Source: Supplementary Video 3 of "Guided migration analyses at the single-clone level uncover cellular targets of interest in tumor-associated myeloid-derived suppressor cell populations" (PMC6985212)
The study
The authors plate MDSCs, immune cells that suppress anti-tumour immunity, on microtextured PDMS or on standard culture plastic and track single cells by time-lapse microscopy. Cells of the mouse MDSC line MSC-2 are also sorted by flow cytometry into granulocytic (CD11b+ Ly6C-low Ly6G+), monocytic (CD11b+ Ly6C-high Ly6G-) and CD11b+ Ly6C+ Ly6G+ subpopulations.

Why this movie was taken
Videos 3-5 show the sorted subpopulations on the textured surface. By order of mention this should be the granulocytic one, but neither the caption nor the frames say so. The view is a single greyscale panel that looks like label-free transmitted light; no fluorescent marker is described for these assays. The fine diagonal lines are the parallel ridges and grooves of the PDMS (about 2 µm wide, 2 µm tall, 2 µm spacing). The methods give one image every 10 min for over 16 h; the movie has 50 frames, so its exact interval and span are uncertain. No clock or scale bar is visible.

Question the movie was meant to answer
What shapes do cells of this subpopulation take on the textured surface, and how, how far and in which directions do individual cells move, if at all?

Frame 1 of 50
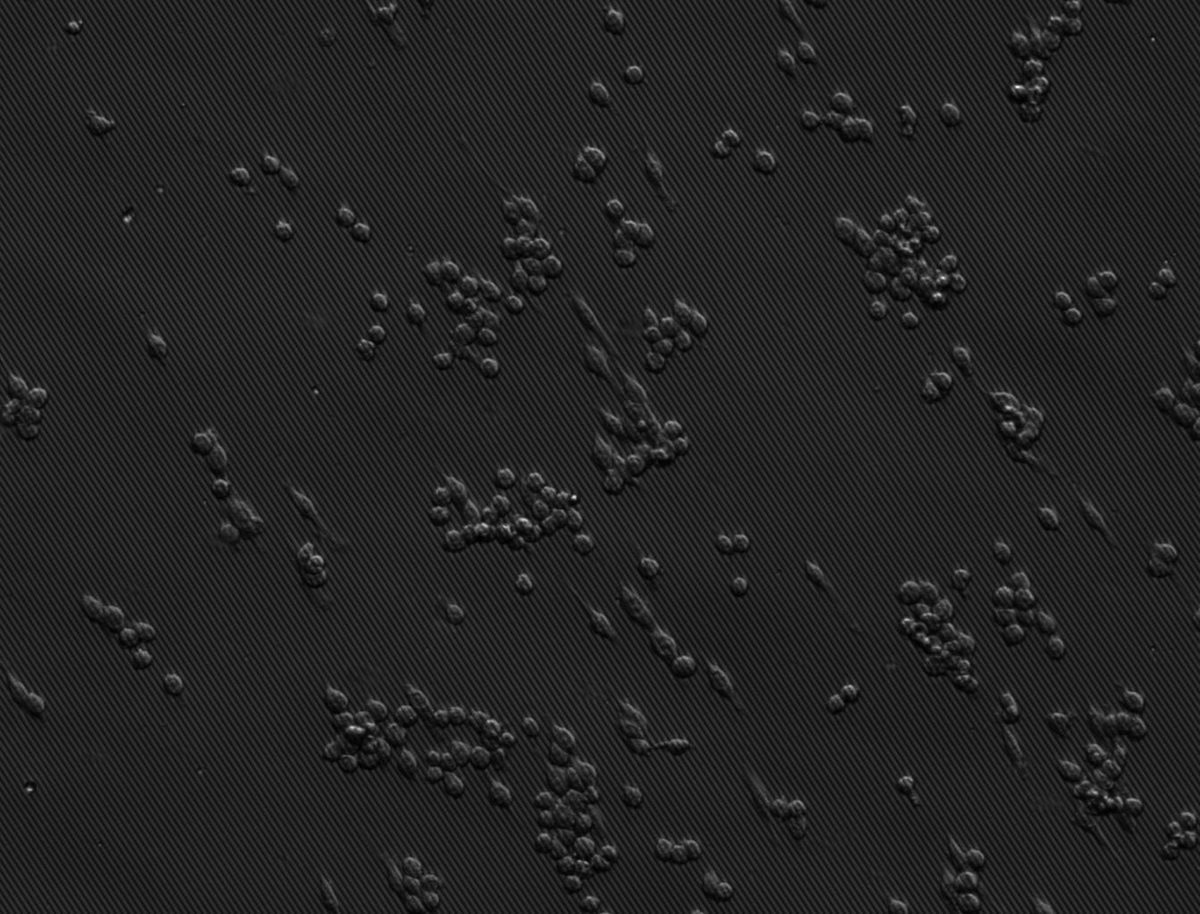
These are myeloid-derived suppressor cells, immature myeloid cells that restrain anti-tumour T cells, sorted from the MSC-2 line (probably the granulocytic fraction, though nothing in the frame identifies it). To crawl, such cells polarise: actin pushes the front out, adhesions grip the substrate and myosin retracts the rear. In many other cell types, micrometre-scale ridges bias this cycle by favouring protrusion and adhesion along their length, a response called contact guidance. The experiment asks whether these cells elongate and travel along the ridges, or stay round and in place.

At the start, the population is mixed and mostly unpolarised. Most cells are round and compact, sitting singly, in pairs or in loose clusters, so they have probably adhered only weakly or spread little. A minority has polarised into spindles with thin tapering processes, nearly all parallel to the ridges, both among isolated cells and at cluster edges, so the texture already seems to orient cell shape. Cluster outlines follow the ridges much less consistently, and contacts between neighbours may compete with guidance. The pairs could be recent divisions or simply touching cells. One frame shows shape, not movement: whether the spindles are migrating, and which end leads, is still open.

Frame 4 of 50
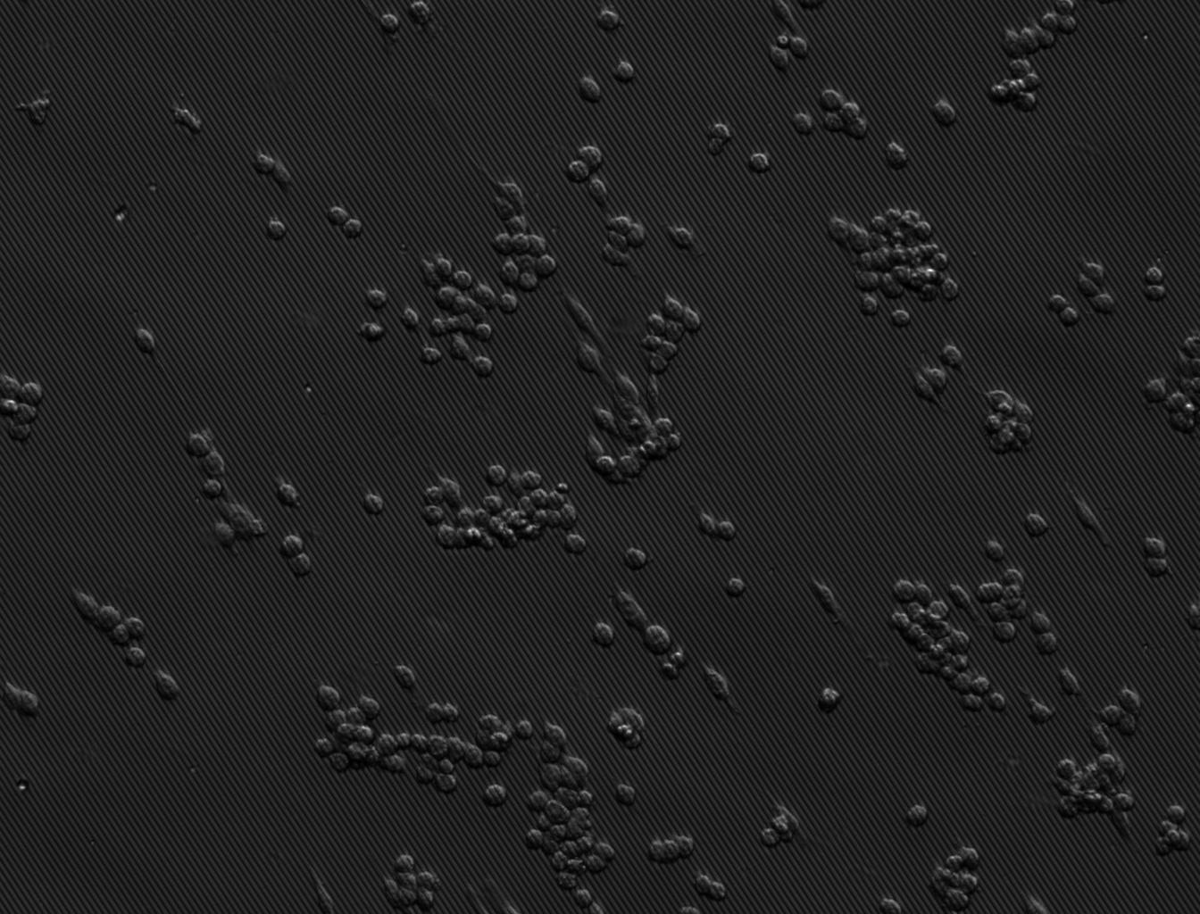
Single cells are now clearly migrating, mostly along the ridges and in both directions. Below the central cluster, a compact cell travels about seven cell diameters at a steady pace, while another leaves a small group to its left and crawls the opposite way to the lower cluster. Opposed paths argue against fluid flow and fit contact guidance, in which grooves set an axis but probably not which end leads.

Shape predicts movement poorly: several spindles barely shift, and one stretches thin and then rounds up, probably as its adhesions release. The first note's inference that round cells are weakly attached and unspread therefore does not mean they are immobile; some compact cells go farthest.

Clusters stay put but reshuffle, some tightening into rosettes, so cell contacts probably hold members back. One round cell in the central chain becomes lobed, then looks like two small cells: possibly a division, though blebbing remains possible.

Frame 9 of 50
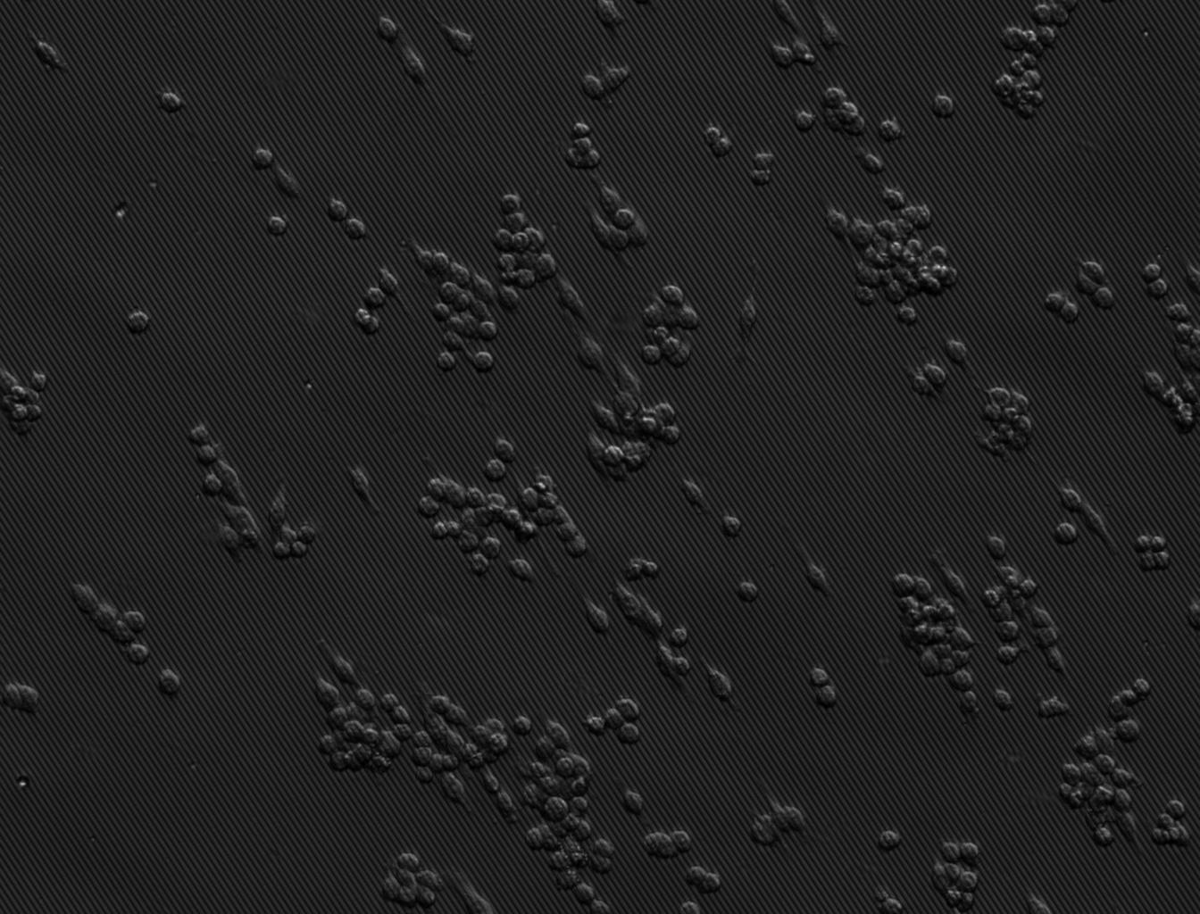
The cells are switching between a compact and a polarised state, so shape here is a passing state more than a cell type. An isolated round cell left of the central cluster becomes a spindle and shifts only slightly along the ridges, while a spindle near the left edge rounds up in place. Polarity can also lead to travel: at the top of an upper cluster, one cell holds a very long, thin process along the ridges, then its body breaks from its neighbours and crawls about seven cell diameters the way the process pointed. That process probably marked its front and gripped the texture before the cell contacts gave way.

The ridges now also shape cluster margins. In the central cluster and the long lower chain, edge cells elongate along the ridges and some start to pull away. Right of the central cluster, a touching pair separates as one partner crawls off along the ridges, so cell contacts restrain migration but can be broken.

Cells also appear to be dividing: several round singles become pairs, and a pair near the right edge becomes a quartet. Some pairs and clusters therefore probably grow by division, not just by aggregation.

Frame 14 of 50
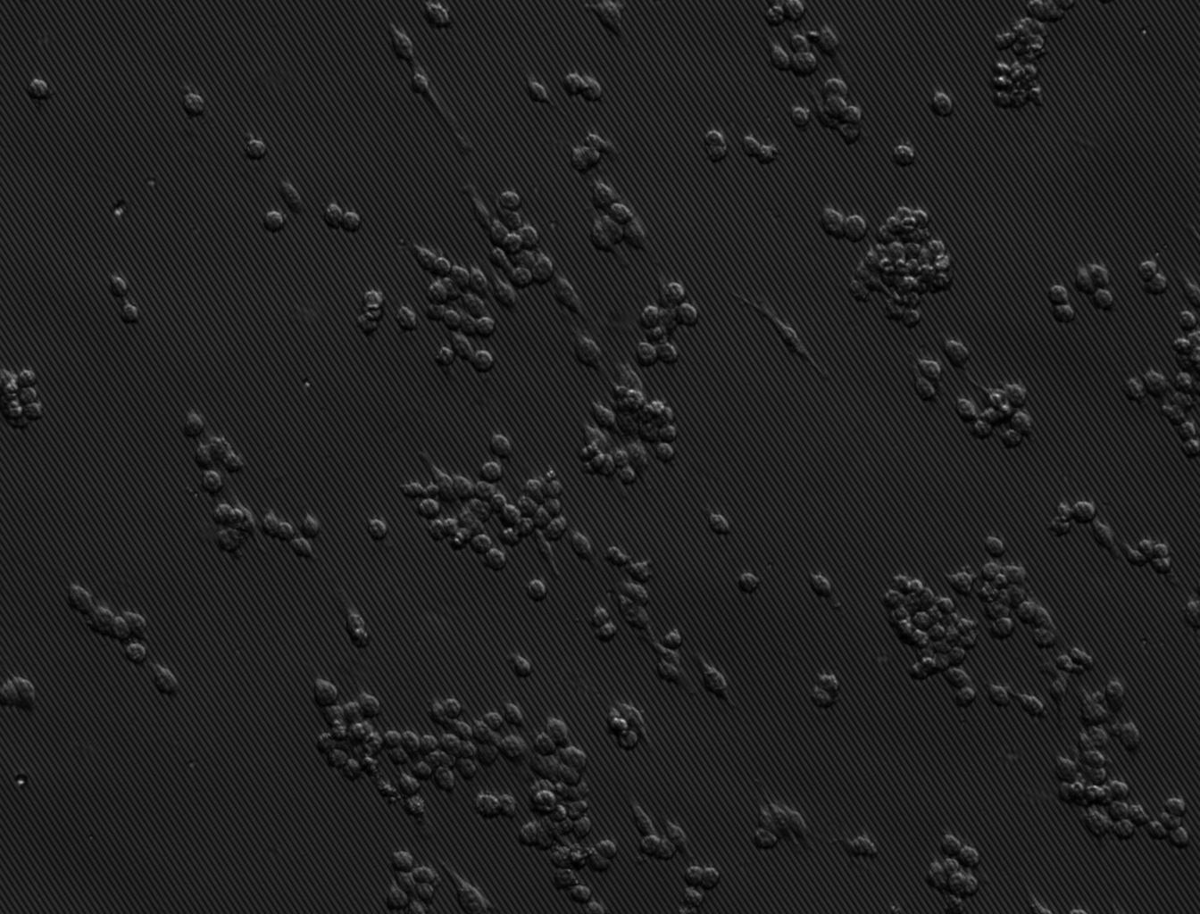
Protrusion and translocation are proving separable in these cells. Two single cells, one below and right of the central cluster and one at the upper left, stretch into long spindles and then round up close to where they started, probably because adhesions fail or neither end wins. Left of the upper-right cluster, another cell now extends thin processes both ways along the ridges. By contrast, the spindle left of the central cluster shortens, yet advances about two cell diameters along them.

Guidance is a bias rather than a rail: a round cell near the upper left briefly elongates at an angle across the ridges, then becomes compact again after a small shift.

Clusters are also coalescing. The two lower-right clusters come into contact, and a loose trio beside the lower chain tightens into one clump, so cell contacts probably pull across the texture. Division probably contributes too, as an isolated round cell near the left edge becomes a pair. Cells cross the gap above the lower chain, but their paths are too ambiguous to assign.

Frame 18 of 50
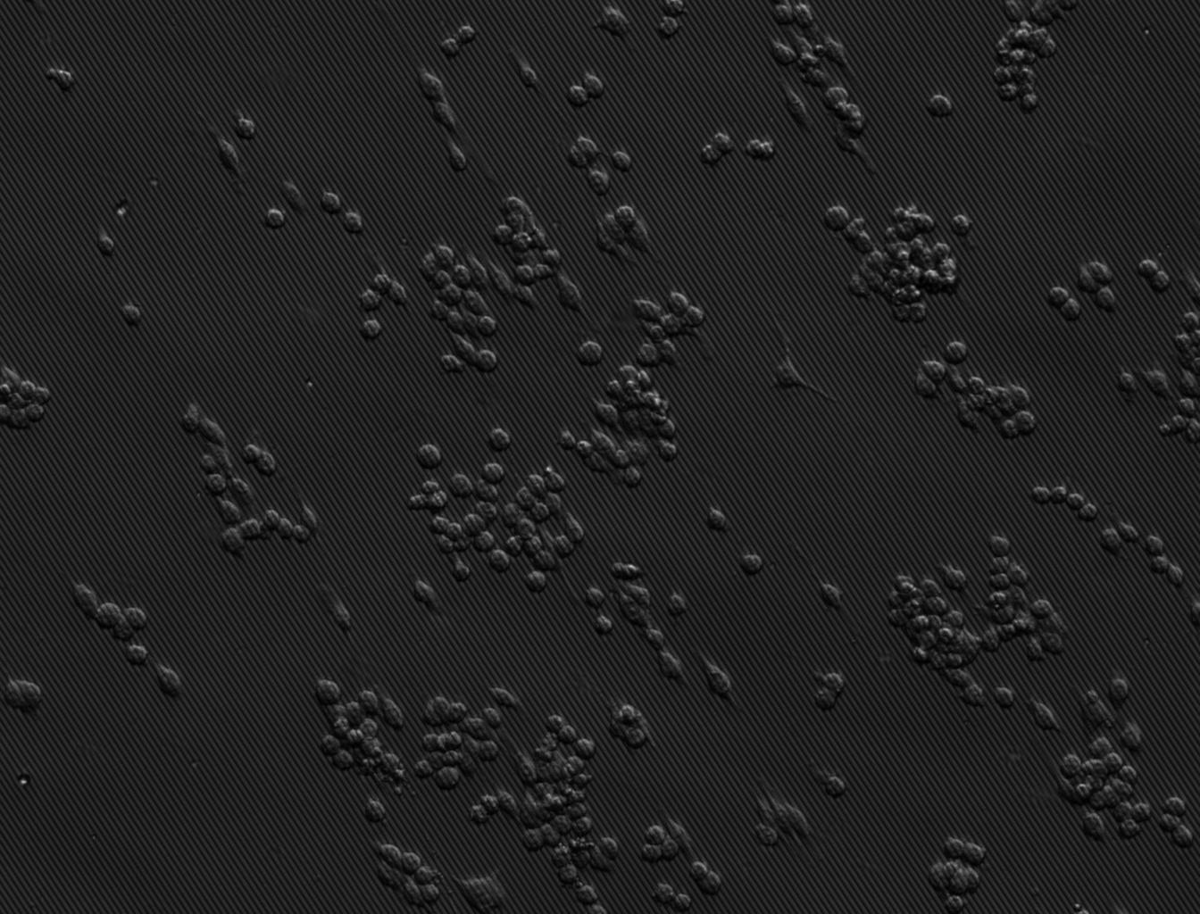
Clusters are exchanging cells and remodelling, so aggregation here is reversible. The long lower chain splits into three clumps: thin cells stretch along the ridges across one opening gap before it clears, probably as traction overcomes cell contacts. The central cluster also loosens. The two lower-right clusters separate and then bridge again, so the coalescence I described in the last note was not stable.

Single cells link these groups. Between the central cluster and lower chain, one compact cell crawls about five cell diameters and docks at the central cluster's lower edge. To its left, a spindle reaches the left-hand chain, while a round cell advances the opposite way, becoming a spindle for part of its path. All three travel roughly along the ridges, strengthening the case for guidance without a fixed direction.

The isolated spindle below and left of the upper-right cluster shortens, then becomes bent and branched, with one process crossing the ridges. Competing protrusions can probably override the groove axis.

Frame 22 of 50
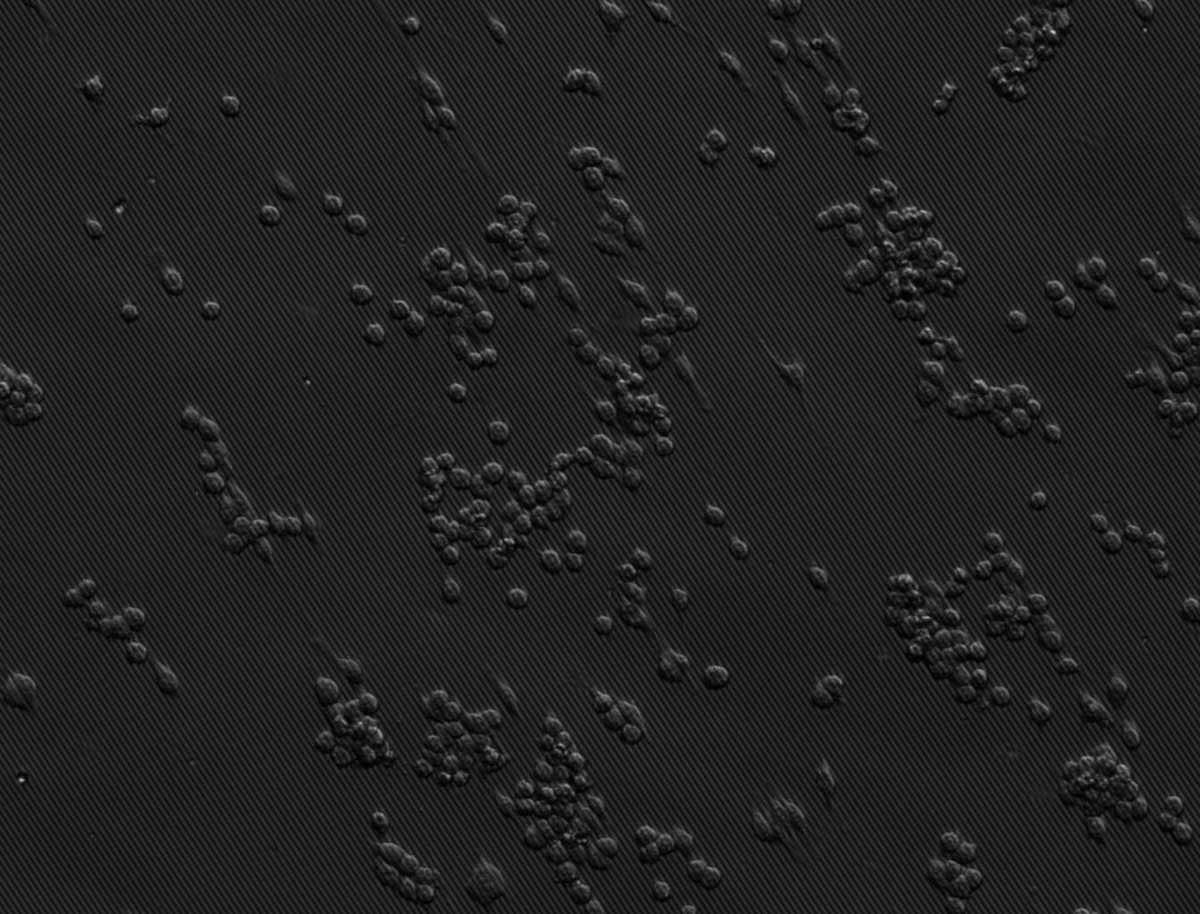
Cell contacts are now working against the groove axis. A narrow chain of small cells closes the gap between the central cluster and the cluster above and right of it, running across the ridges. Neighbours probably pull on or crawl over one another, so topography guides single cells better than clustered ones.

Traffic away from the clusters still follows the texture, and touching cells can share it. A pair just off the left-hand chain moves up together by about eight cell diameters, roughly along the ridges, in three frames; the partners then part, one stopping while the other crawls on. Contact therefore does not always hold cells still. A spindle crawls four to five diameters up to the same chain and docks beneath it, while a spindle from the top group probably joins the upper-right cluster, travelling the opposite way. The branched cell becomes a spindle again almost in place, though it is broadening sideways once more, so its groove alignment is unstable.

Below the central cluster, two spindles at the tail of the loose chain become broad or round with little displacement. Adhesion loss or rounding before mitosis could explain this. A lone round cell between the top group and the upper-right corner cluster becomes two smaller cells, a probable division.

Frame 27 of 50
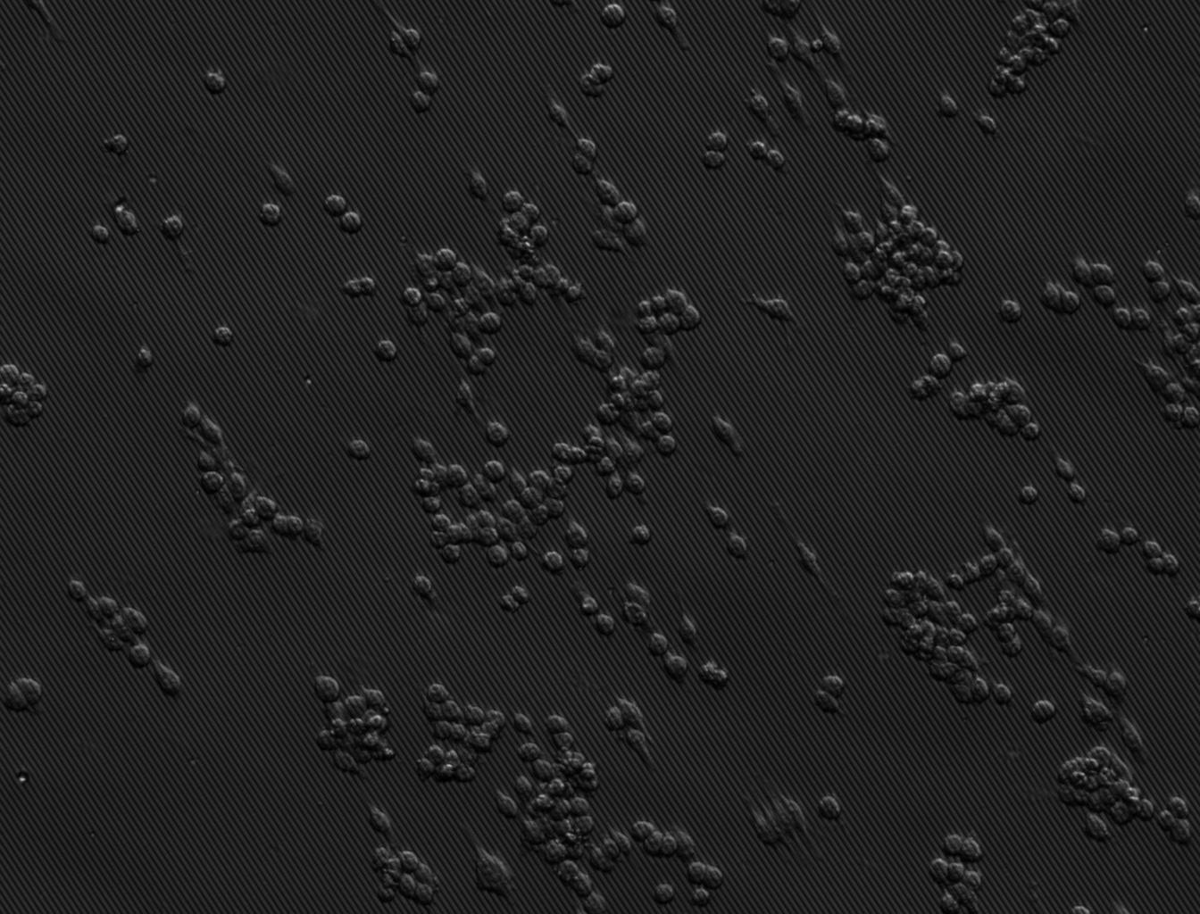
Central-cluster traffic is running both ways along the ridges. A spindle at the edge of the lower chain's leftmost clump breaks away, crawls about seven cell diameters and merges with the foot of the left-hand chain, roughly where an earlier spindle docked. Meanwhile, a spindle at the cluster above and right of the central one detaches and travels about four diameters the opposite way.

Guidance remains incomplete. The formerly branched cell advances about three diameters but again lies at an angle to the grooves, so its off-axis polarisation recurs. A round cell appears to leave the central cluster's left edge obliquely. The cross-ridge chain persists, showing that cell contacts can hold against the texture.

Below the central cluster, an isolated round cell stays put, then becomes two small lobes, probably by division. One of the cells that rounded at the loose chain's tail also looks double, favouring mitotic rounding there. Some immobility may thus reflect the cell cycle rather than failed migration.

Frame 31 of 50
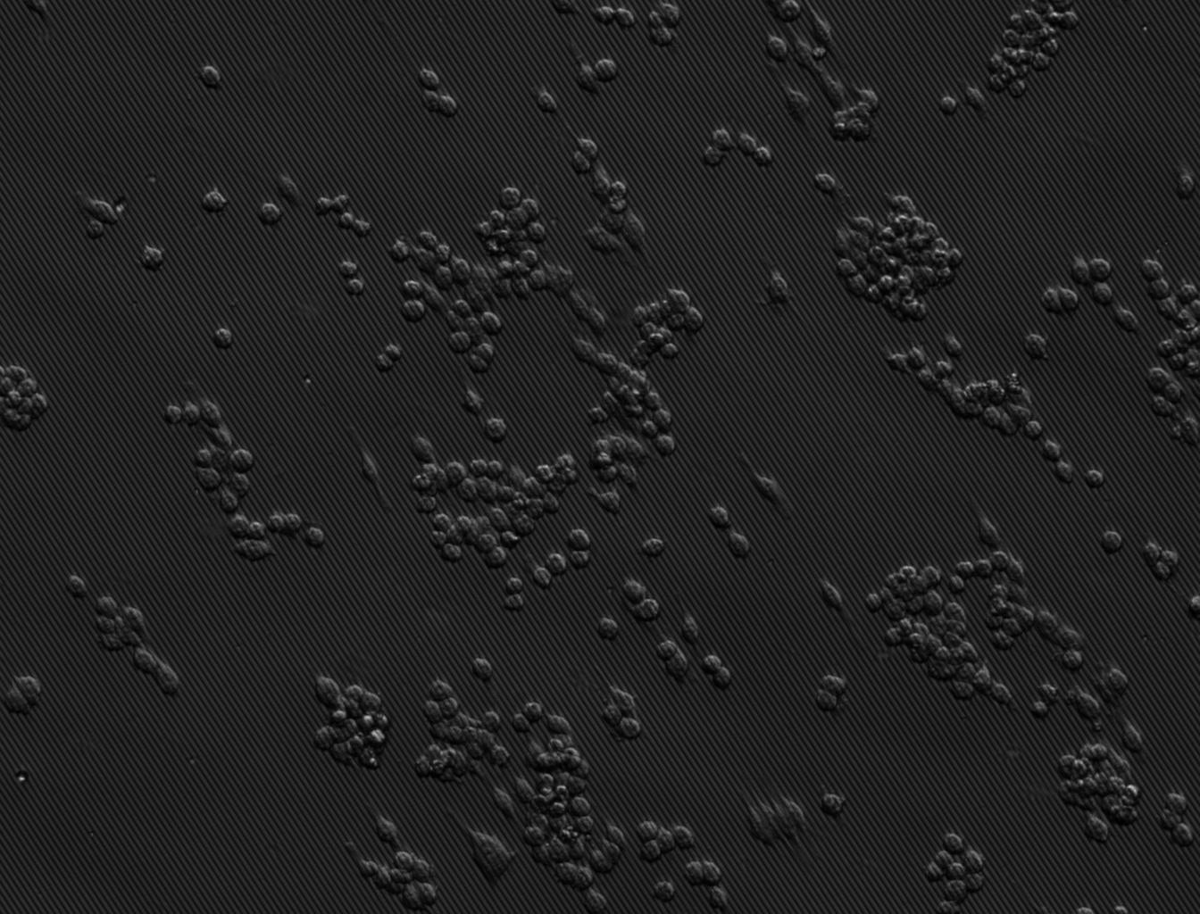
Single cells are repolarising faster than they travel. Between the left-hand chain and the central cluster, one cell goes from round to spindle, rounds again, then stretches into a thinner spindle, shifting only slightly back and forth along the ridges. Front and rear probably fail to stabilise. By contrast, the spindle right of the central cluster keeps its polarity and advances about three cell diameters, so persistence, more than elongation itself, separates travellers from non-travellers.

The cross-ridge chain beside the central cluster thins and opens a narrow gap, so its hold against the texture was temporary. Above it, elongated cells now form a stream along the ridges towards the neighbouring cluster. Contacts can still override guidance: below the upper-right cluster, a loose trio joins its neighbour in an oblique chain.

Proliferation probably continues. Both members of an upper-left pair become two cells almost together, suggesting synchronised sisters, and a stationary round cell left of the central cluster becomes a doublet.

